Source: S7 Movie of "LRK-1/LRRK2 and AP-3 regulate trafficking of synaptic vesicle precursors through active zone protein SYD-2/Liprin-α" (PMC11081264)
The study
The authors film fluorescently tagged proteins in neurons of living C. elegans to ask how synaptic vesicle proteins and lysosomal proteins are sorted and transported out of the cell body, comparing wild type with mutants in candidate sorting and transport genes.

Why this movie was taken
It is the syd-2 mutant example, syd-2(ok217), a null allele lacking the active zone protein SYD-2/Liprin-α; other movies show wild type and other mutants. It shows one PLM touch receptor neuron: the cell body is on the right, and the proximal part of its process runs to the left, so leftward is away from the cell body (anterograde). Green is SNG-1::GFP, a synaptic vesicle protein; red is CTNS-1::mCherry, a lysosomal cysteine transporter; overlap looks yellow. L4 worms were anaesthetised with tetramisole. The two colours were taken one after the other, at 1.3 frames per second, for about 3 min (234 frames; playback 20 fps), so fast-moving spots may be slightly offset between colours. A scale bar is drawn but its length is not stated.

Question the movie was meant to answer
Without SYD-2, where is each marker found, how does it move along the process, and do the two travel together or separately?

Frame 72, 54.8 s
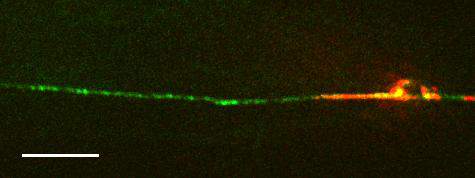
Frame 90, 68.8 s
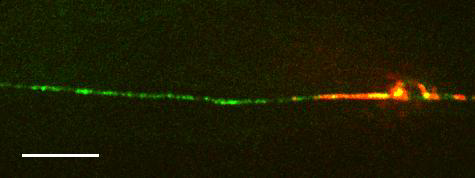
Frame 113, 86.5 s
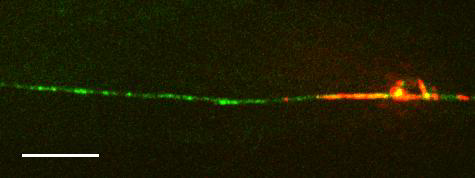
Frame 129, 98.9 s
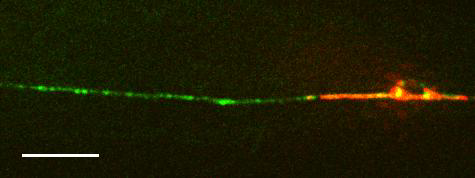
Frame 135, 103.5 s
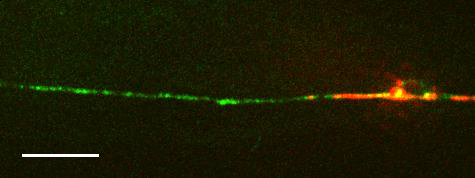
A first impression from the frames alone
CTNS-1-rich rods appear to detach on the posterior side and cross the soma repeatedly, each time toward the axon side. Seen: around 50-55 s a continuous arch parts near its posterior base and the remaining arm shortens toward the axon side. By 161.5-164.5 s a rod with a gap behind it meets the axon-side arm. By 180.0 s another free rod lies across the top of the soma with a stub left at the posterior patch. All three apparent crossings go the same way, and none is seen in reverse. Inference: an endolysosomal tubule is pulled, cut and handed across the soma, so the soma may route lysosomal membrane from the posterior neurite to the axon. The background does not mention such a route. Fusion and fission are not resolved, and focus changed just before the later events.

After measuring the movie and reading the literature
Lysosome rods cross a neuron's body both ways
In one living worm neuron, rod-shaped pieces of lysosome-like membrane part from one side of the cell body and slide over the probable nucleus toward the axon side, while other such membrane moves the opposite way along the base of the same cell.

First, what cannot be shown. This is one cell in one plane, so fission, fusion, delivery to the axon and any role of SYD-2 are untested. No clean rod crossing was found in the three other movies with a usable soma, and there is no wild-type CTNS-1 soma to compare.

What is seen is still clear. The cell body has two bright patches of CTNS-1 membrane, at the axon side and the posterior side, around a dim centre that is probably the nucleus. Three times, membrane from the posterior patch parts and moves over this centre toward the axon; two crossings finish and one is under way when the film ends. In the first, an arm reaches the axon-side patch at frame 64, parts posteriorly at 67, and draws in by about 76. In the second, a rod is free at both ends at frames 209-212, joins at 213 and is gone by 218. The space behind it falls to the level of the empty arch, both ends move together, and its red signal changes by only about 7%. A tilting continuous tubule is therefore unlikely, and the focus jump at frames 199-202 had passed.

The statement that nothing goes in reverse is wrong. An early arm retracts posteriorly. At frames 105-113 a tubule grows from the axon-side patch along the base toward the posterior, and a gap opens at the axon neck. At frames 126-132 membrane slides out into the posterior neurite. Three of three one-way arch events are too few for a rule (p=0.25).

The inferred supply of membrane to the axon is not supported. Axonal red rose around the first event but had begun to rise before contact, and did not rise after the second.

In unc-104 and apb-3 the two patches also bridge and part, so 2 of 3 usable somata share the looser behaviour, not the crossing.

Figs 1 and 4 and S1, S3 and S5 show still cell bodies or movement in the process, not soma crossings. The nearest paper I opened reports transient tubules from lysosomes in wild-type touch neuron somata, and long tubules when severing is impaired. What remains new is the passage of whole rods between opposite poles, in one cell.

I conclude that this is a vivid case of known tubular lysosome dynamics, with two-way traffic across the soma; a dedicated posterior-to-axon route is conjecture.

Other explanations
1. One continuous tubule tilting through focus (about 10%). For: single plane; focus jump at frames 199-202; gap of event 1 above background in some frames. Against: event 2 gap at empty-arch level, both ends moving together, focus steady after frame 203; event 1 precedes the jump. A thin unresolved or out-of-focus link cannot be excluded.
2. Dedicated one-way posterior-to-axon delivery (about 8%). For: 3 of 3 detached arch rods head axonward. Against: base traffic and posterior outflow, no axon rise after event 2, not repeated in 3 usable somata. The paper's Fig 1D also shows mostly retrograde CTNS-1 movement in syd-2, though in the process rather than the soma.
3. Drift, display or splice artefact (under 2%). Against: patches stay put while only the rod moves; no repeated frames.
4. Specific to loss of SYD-2: not testable without a wild-type CTNS-1 soma. Bridging in unc-104 and apb-3 shows that the looser network dynamics are not confined to syd-2.

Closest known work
Nearest opened: PMC10002637 (by keyword). C. elegans ALM touch neurons: loss of RME-8, or of dyn-1 and others, causes elongated lysosomal tubules. Its Movie S2 legend reports transient tiny tubules from an LMP-1 lysosome in a wild-type soma at 1 s intervals, and its S1 an rme-8 tubule that expands and contracts without severing; tubule severing by dynamin is the accepted model. It also describes oscillating lysosomal tubules in proximal processes of mouse neurons depleted of RME-8. Same: tubular lysosome dynamics in touch neuron somata. Left as new: whole rods passing between opposite poles of a PLM soma, with opposite traffic along the base (1 cell).
PMC8302662 (abstract only): ER tubules govern lysosome entry from soma to axon in mammals; source is not a second neurite.
PMC5412567 (abstract only): endosomal tubule fission at ER contacts.
PMC7478246 (abstract only): SV precursors and lysosomes are moved by different mechanisms in mammalian axons.
PMC11081264: the source paper.

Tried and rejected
First path kymograph was misplaced in y because the frame label offset was counted as image; it showed no crossing and was discarded for the corrected path. Mass balance cannot prove delivery: saturated axon-side patch, field open at both ends; axon rise began before contact. Colour-bleed check by green-on-red slopes gave 0.17 (posterior neurite) and 0.43 (axon tubule) against 0.25-0.34 on the arch: inconclusive. In S2 a faint top rod drifts slowly posterior at frames ~197-233 and a small spot goes axonward at frames ~3-15: too weak to count, and the posterior patch drifts too.

